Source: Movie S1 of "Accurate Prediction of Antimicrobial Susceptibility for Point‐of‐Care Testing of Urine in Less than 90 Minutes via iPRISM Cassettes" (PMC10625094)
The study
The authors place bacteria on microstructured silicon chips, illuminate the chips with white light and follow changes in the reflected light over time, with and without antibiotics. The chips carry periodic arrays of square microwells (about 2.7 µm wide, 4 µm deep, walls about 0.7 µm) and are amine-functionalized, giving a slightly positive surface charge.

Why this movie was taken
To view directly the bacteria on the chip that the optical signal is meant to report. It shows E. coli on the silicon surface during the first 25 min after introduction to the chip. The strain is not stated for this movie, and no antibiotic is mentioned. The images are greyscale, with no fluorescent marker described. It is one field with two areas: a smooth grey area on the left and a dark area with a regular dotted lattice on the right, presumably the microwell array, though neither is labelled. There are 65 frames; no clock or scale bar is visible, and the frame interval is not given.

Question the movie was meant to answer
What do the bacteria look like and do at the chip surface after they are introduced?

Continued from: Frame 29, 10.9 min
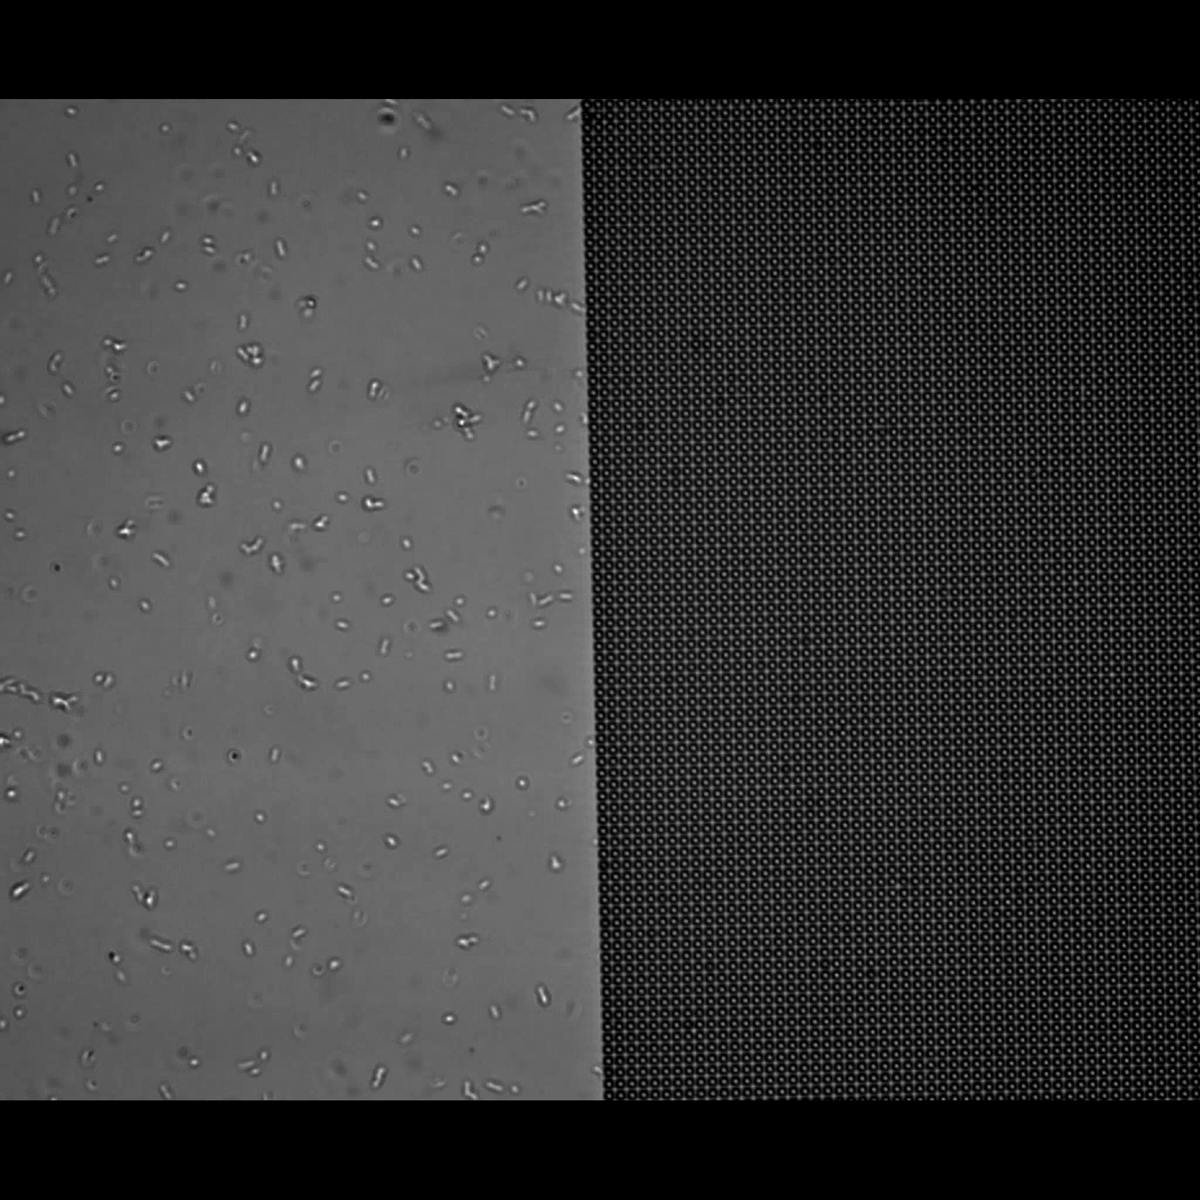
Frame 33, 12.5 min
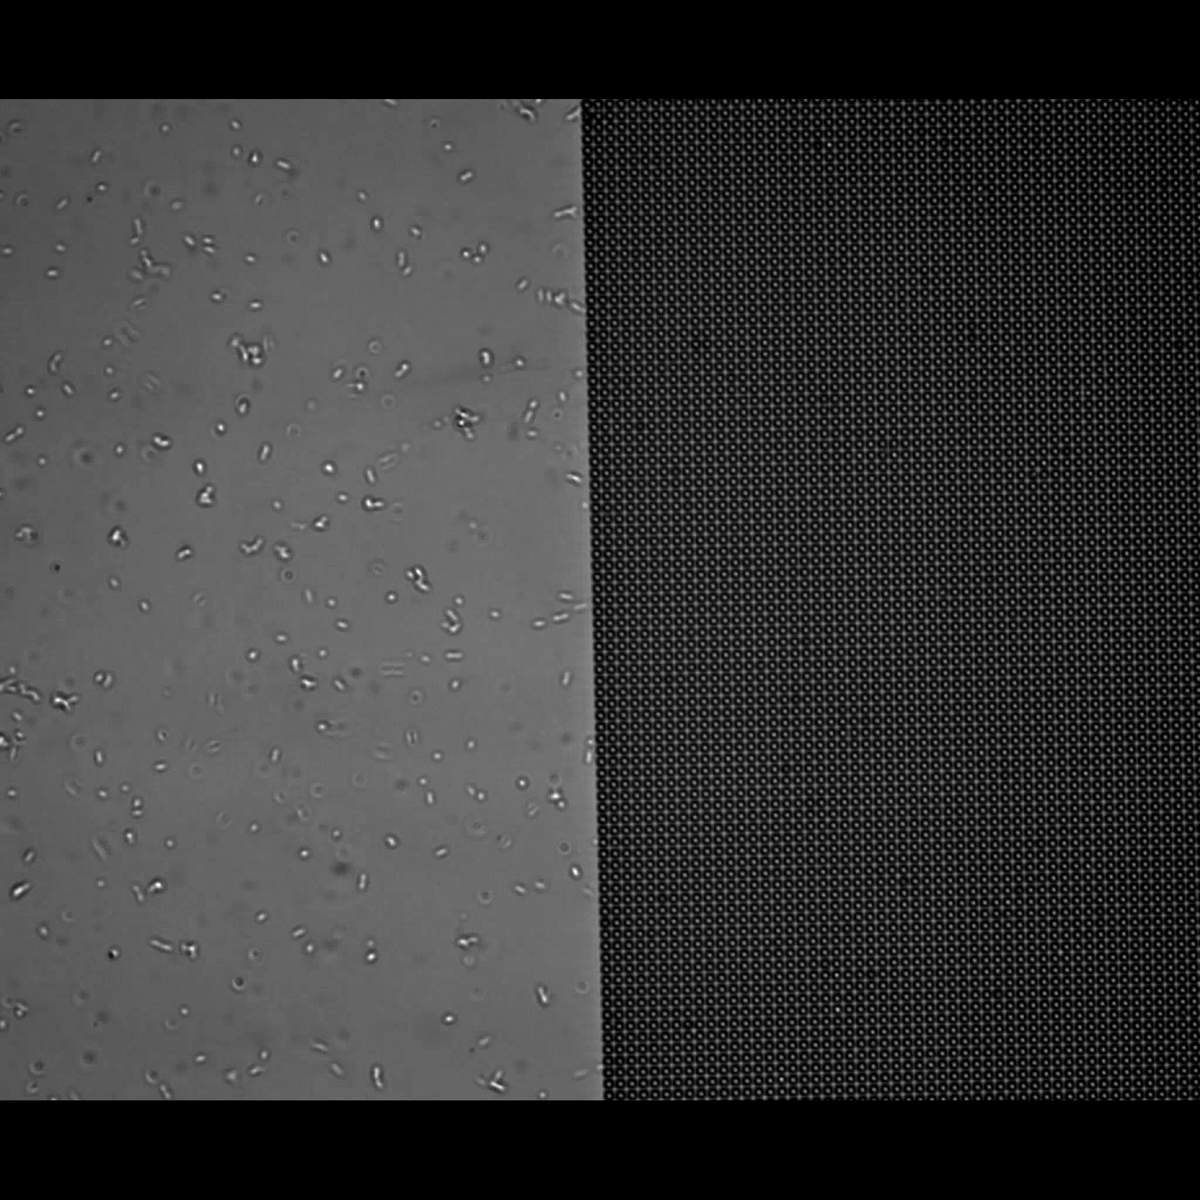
A pulse of flow seems to cross the chip around 12.1 min and to test which cells are held. In that frame the suspended cells are streaked along one shared direction, perpendicular to the array border, while attached neighbours stay sharp. By 12.5 min the suspended cells have shifted together about 4 µm away from the array, opposite to their earlier drift. A stage or focus shift would have moved or blurred the attached cells too. Faint, defocused rods now lie across the lower middle, where few were visible at 10.9 min, so the flow probably delivered them. Whether they stick will show whether supply or capture limits occupancy.

Weakly held cells change sites in the same step. Just before it, the dark-centred cell is still near its site and looks like a slanted, blurred rod again at 11.7 min, so turning end-on was reversible. Above it, a rod swings from steep to the opposite tilt by 11.7 min, then is gone by 12.1 min.

Nearby, three rods gather into a hook by 12.1 min, and a group at the array border rearranges. The left-edge chain and central stacked pair remain fixed.

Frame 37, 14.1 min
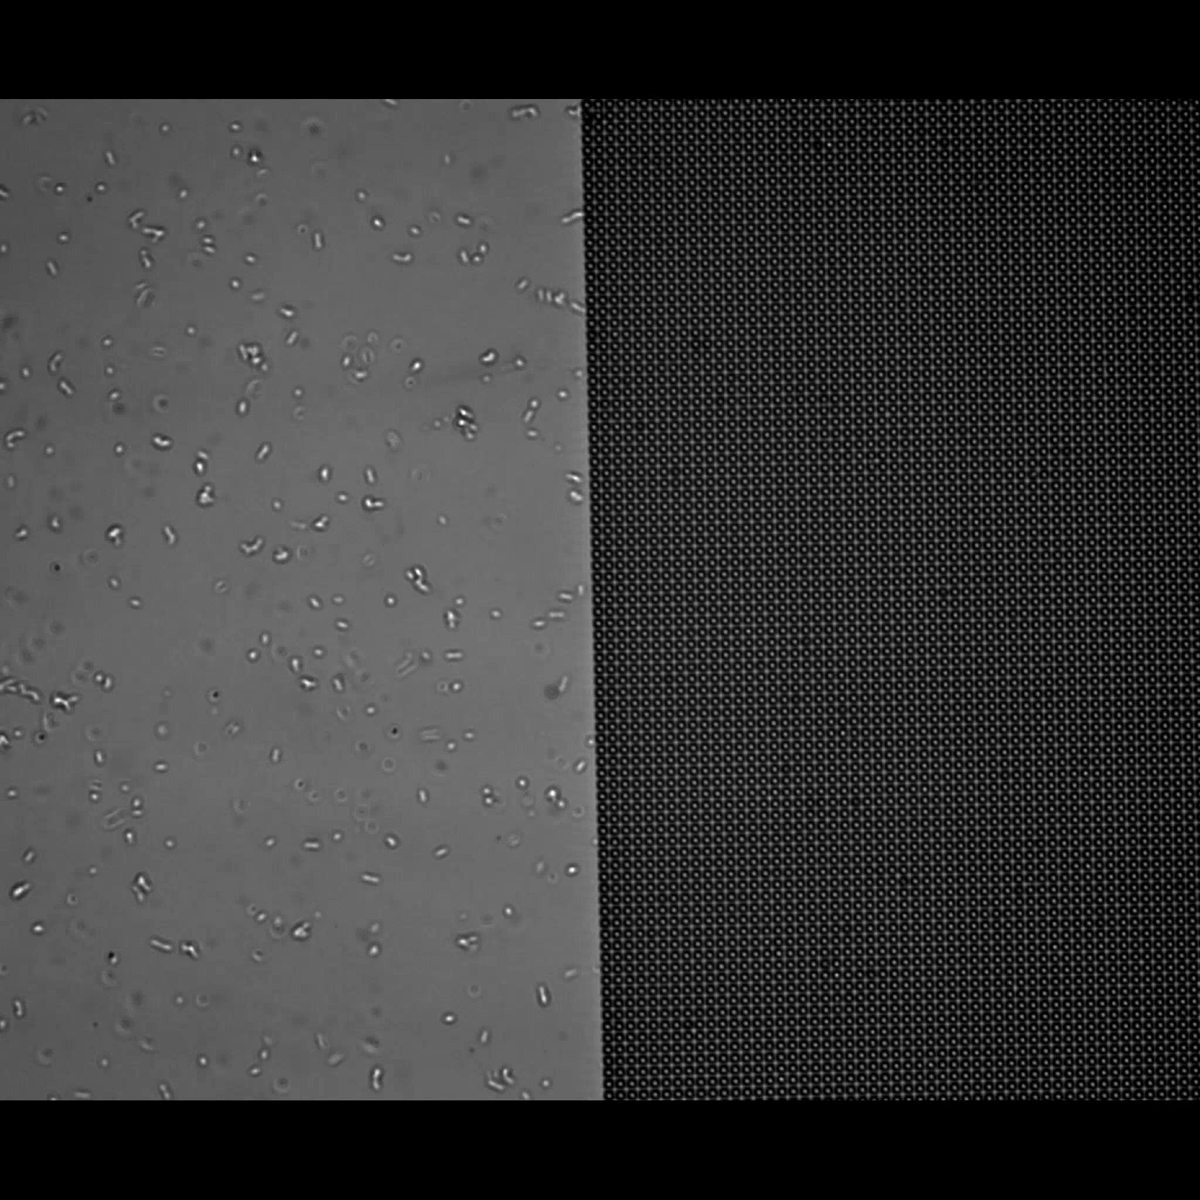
The batch of cells near the chip is lingering rather than sticking in bulk, which suggests that capture, not supply, limits occupancy here. Most of the defocused cells in the lower middle are still out of focus at 14.1 min. One defocused rod just above them turns gradually from flat to diagonal and then leans the other way, moving only about a body length or two. That fits Brownian rotation near the surface or a loose tether better than swimming.

Among the sharper cells, contacts keep adjusting. Left of centre, a rod shortens to a compact spot at 12.9 min, then swings up steeply and leans the opposite way at one site, as if pivoting on a pole. Another in the lower smooth area turns from upright to flat by 13.3 min and stays flat, perhaps gaining contact along its side. A cell appears beside a lone compact cell by 13.3 min and draws closer. The three-rod hook has folded into a tighter cluster. The left-edge chain holds, with no clear net gain.

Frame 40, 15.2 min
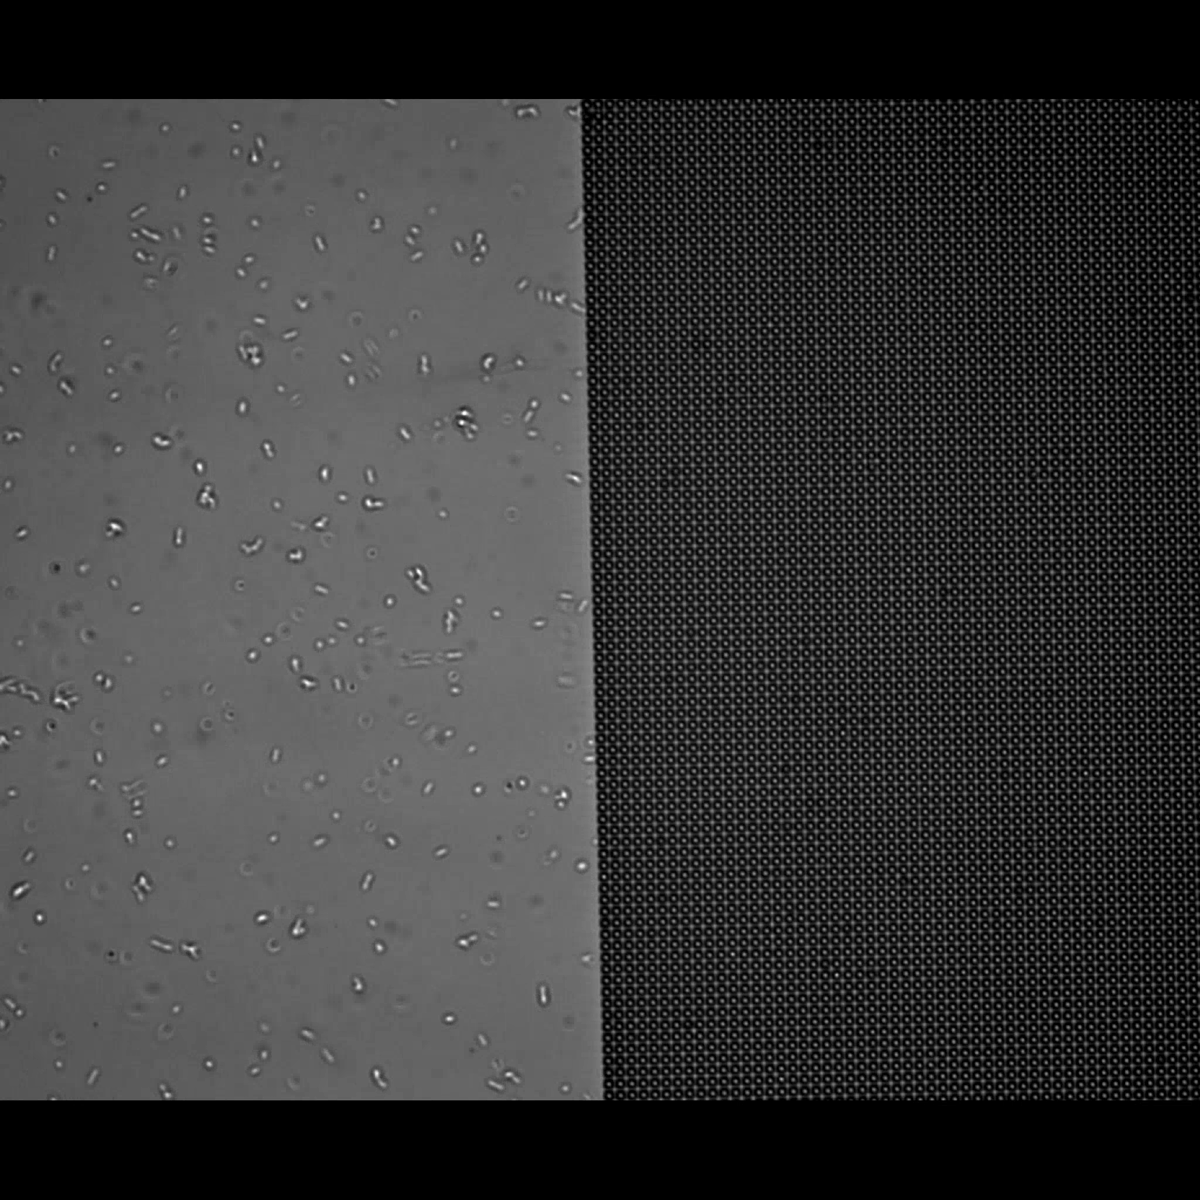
Capture from the liquid is working one cell at a time. In the upper middle, a faint ringed cell sharpens gradually at nearly the same site until, by 15.2 min, it shows a crisp rod profile, the clearest landing so far. Whether it will hold is unknown. The defocused batch lower down has thinned without matching gains on the chip, so most of those cells probably drifted away, which again points to capture as the limit.

Near it, a long defocused cell turns from diagonal to flat and settles roughly in line with a fixed rod's end by 15.2 min, but stays blurred, so it is probably hovering rather than joined. Above centre, an in-focus rod passes steadily from one lean through upright to the opposite lean, suggesting hindered Brownian rotation about a tether. A flat rod in the lower area turns steep by 14.8 min, so lying flat, which I took as possible side contact, need not mean firm attachment. The left-edge chain and central stacked pair still hold.

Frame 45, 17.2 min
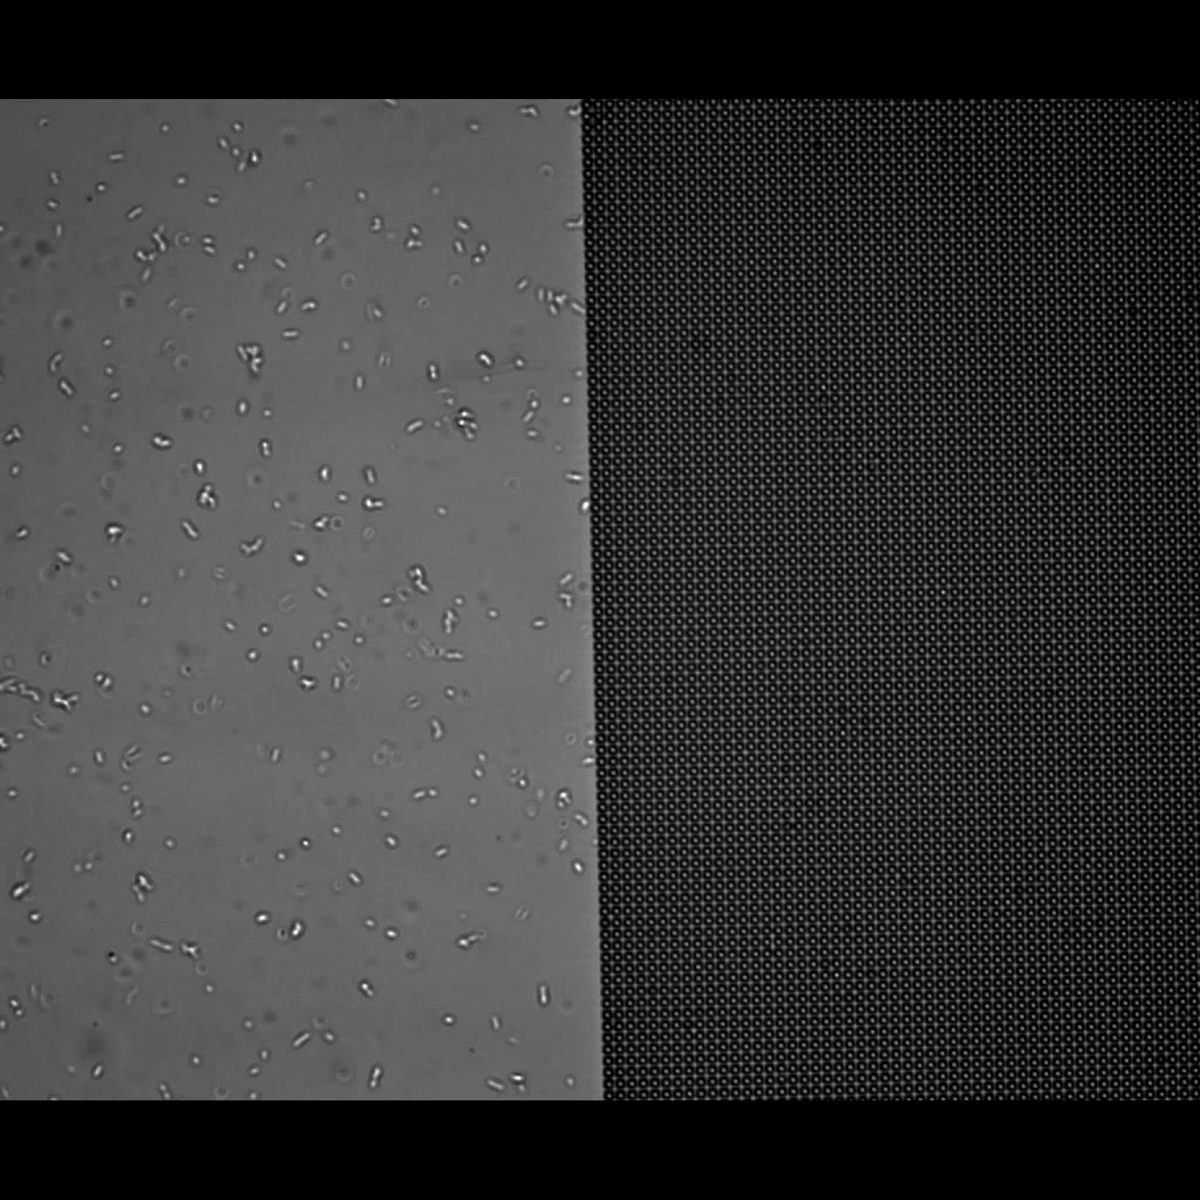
Rotation of weakly held cells proves reversible, which points to thermal jostling about a small contact rather than progressive detachment. Near the array, a sharp rod swings from upright to almost flat by 16.0 min, then back to upright by 17.2 min, staying within about a body length. Tilting therefore need not precede release. The cell that landed in the upper middle by 15.2 min is still in focus at 17.2 min and pivots near its site, so that landing has so far produced a tethered cell rather than a firmly fixed one. Left of centre, another rod passes more slowly from upright to a steady slant while keeping its site.

The long defocused cell that had lined up with a fixed rod does not join it: it swings away into a diagonal by 16.4 min and remains blurred just off the rod's end. This supports hovering or a loose tether, not adhesion between the cells. Farther left, a rod becomes clear beside a dark compact cell by 17.2 min, probably settling from the liquid. The left-edge chain and central stacked pair hold, and the number of in-focus cells is edging up.

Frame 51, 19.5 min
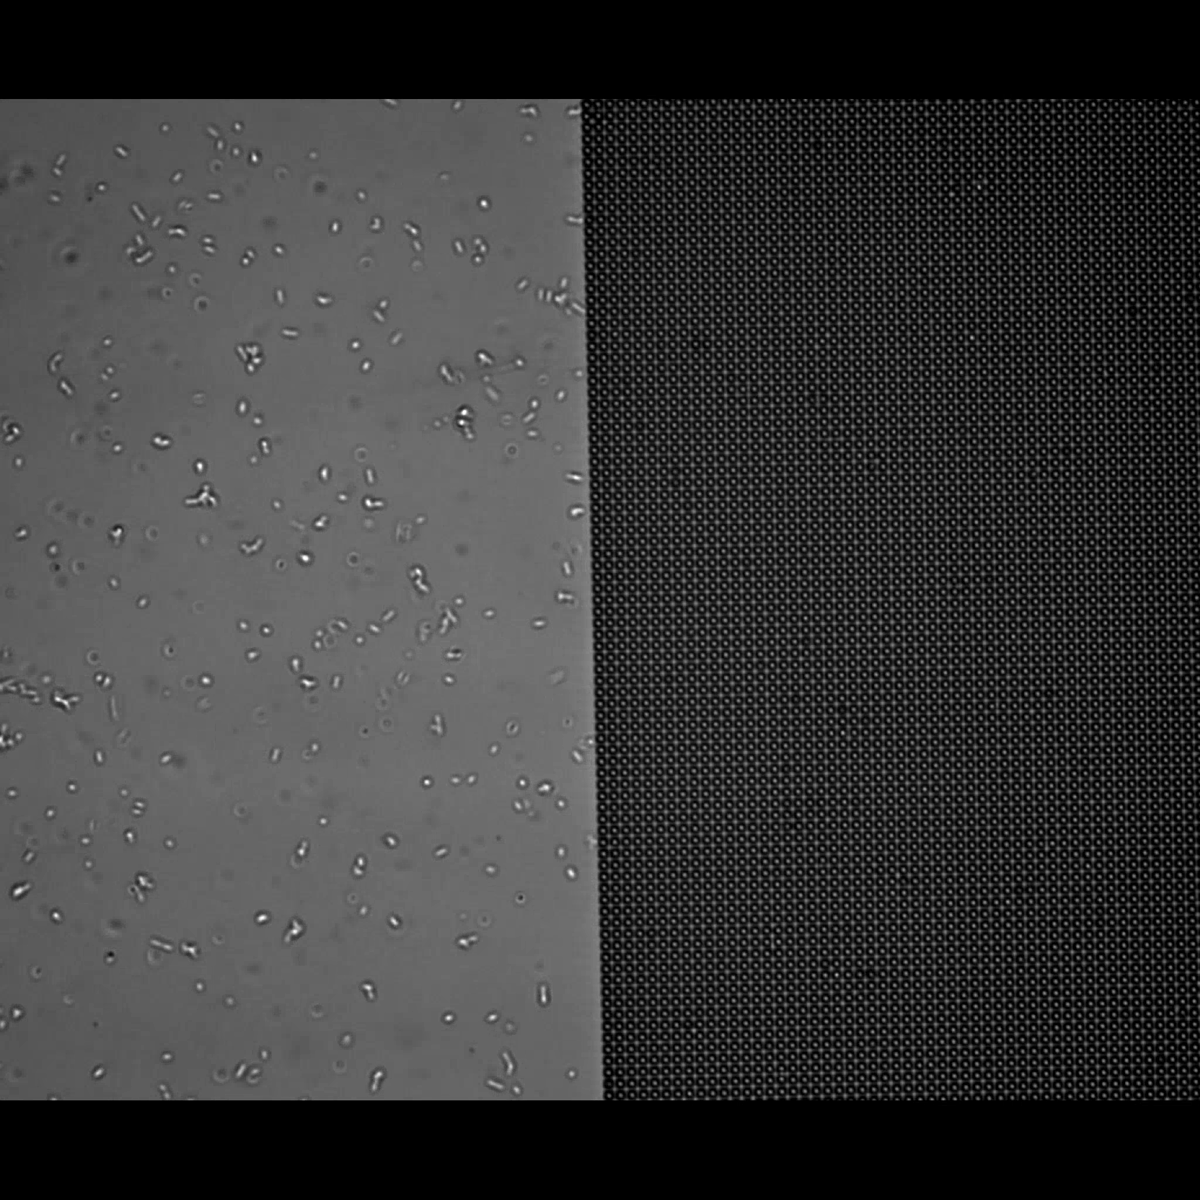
Attachment can include joining an established group. In the left middle of the smooth area, a slanted rod just below a long-held cluster touches it at 18.0 min, lies along its side by 18.4 min and keeps that place through 19.5 min. The chip may still be what holds it, rather than cohesion between cells. The opposite outcome also occurs: the cell that landed in the upper middle by 15.2 min pivots there until 17.6 min and is gone by 18.0 min, so its capture lasted only a few minutes.

Other cells stay loose. Below the left-edge chain, a slanted defocused pair stands upright by 18.0 min and curves at 18.4 min; at 18.8 min a long, faint cell lies in the same place, upright by 19.1 min. This is probably the same pair straightened out, perhaps unseparated daughters, hovering and moving toward the chain. Right of centre, a rod swings from one lean through upright to the other and partly back, again supporting reversible rotation about a tether. The left-edge chain and central stacked pair hold. Arrivals again slightly outpace losses.

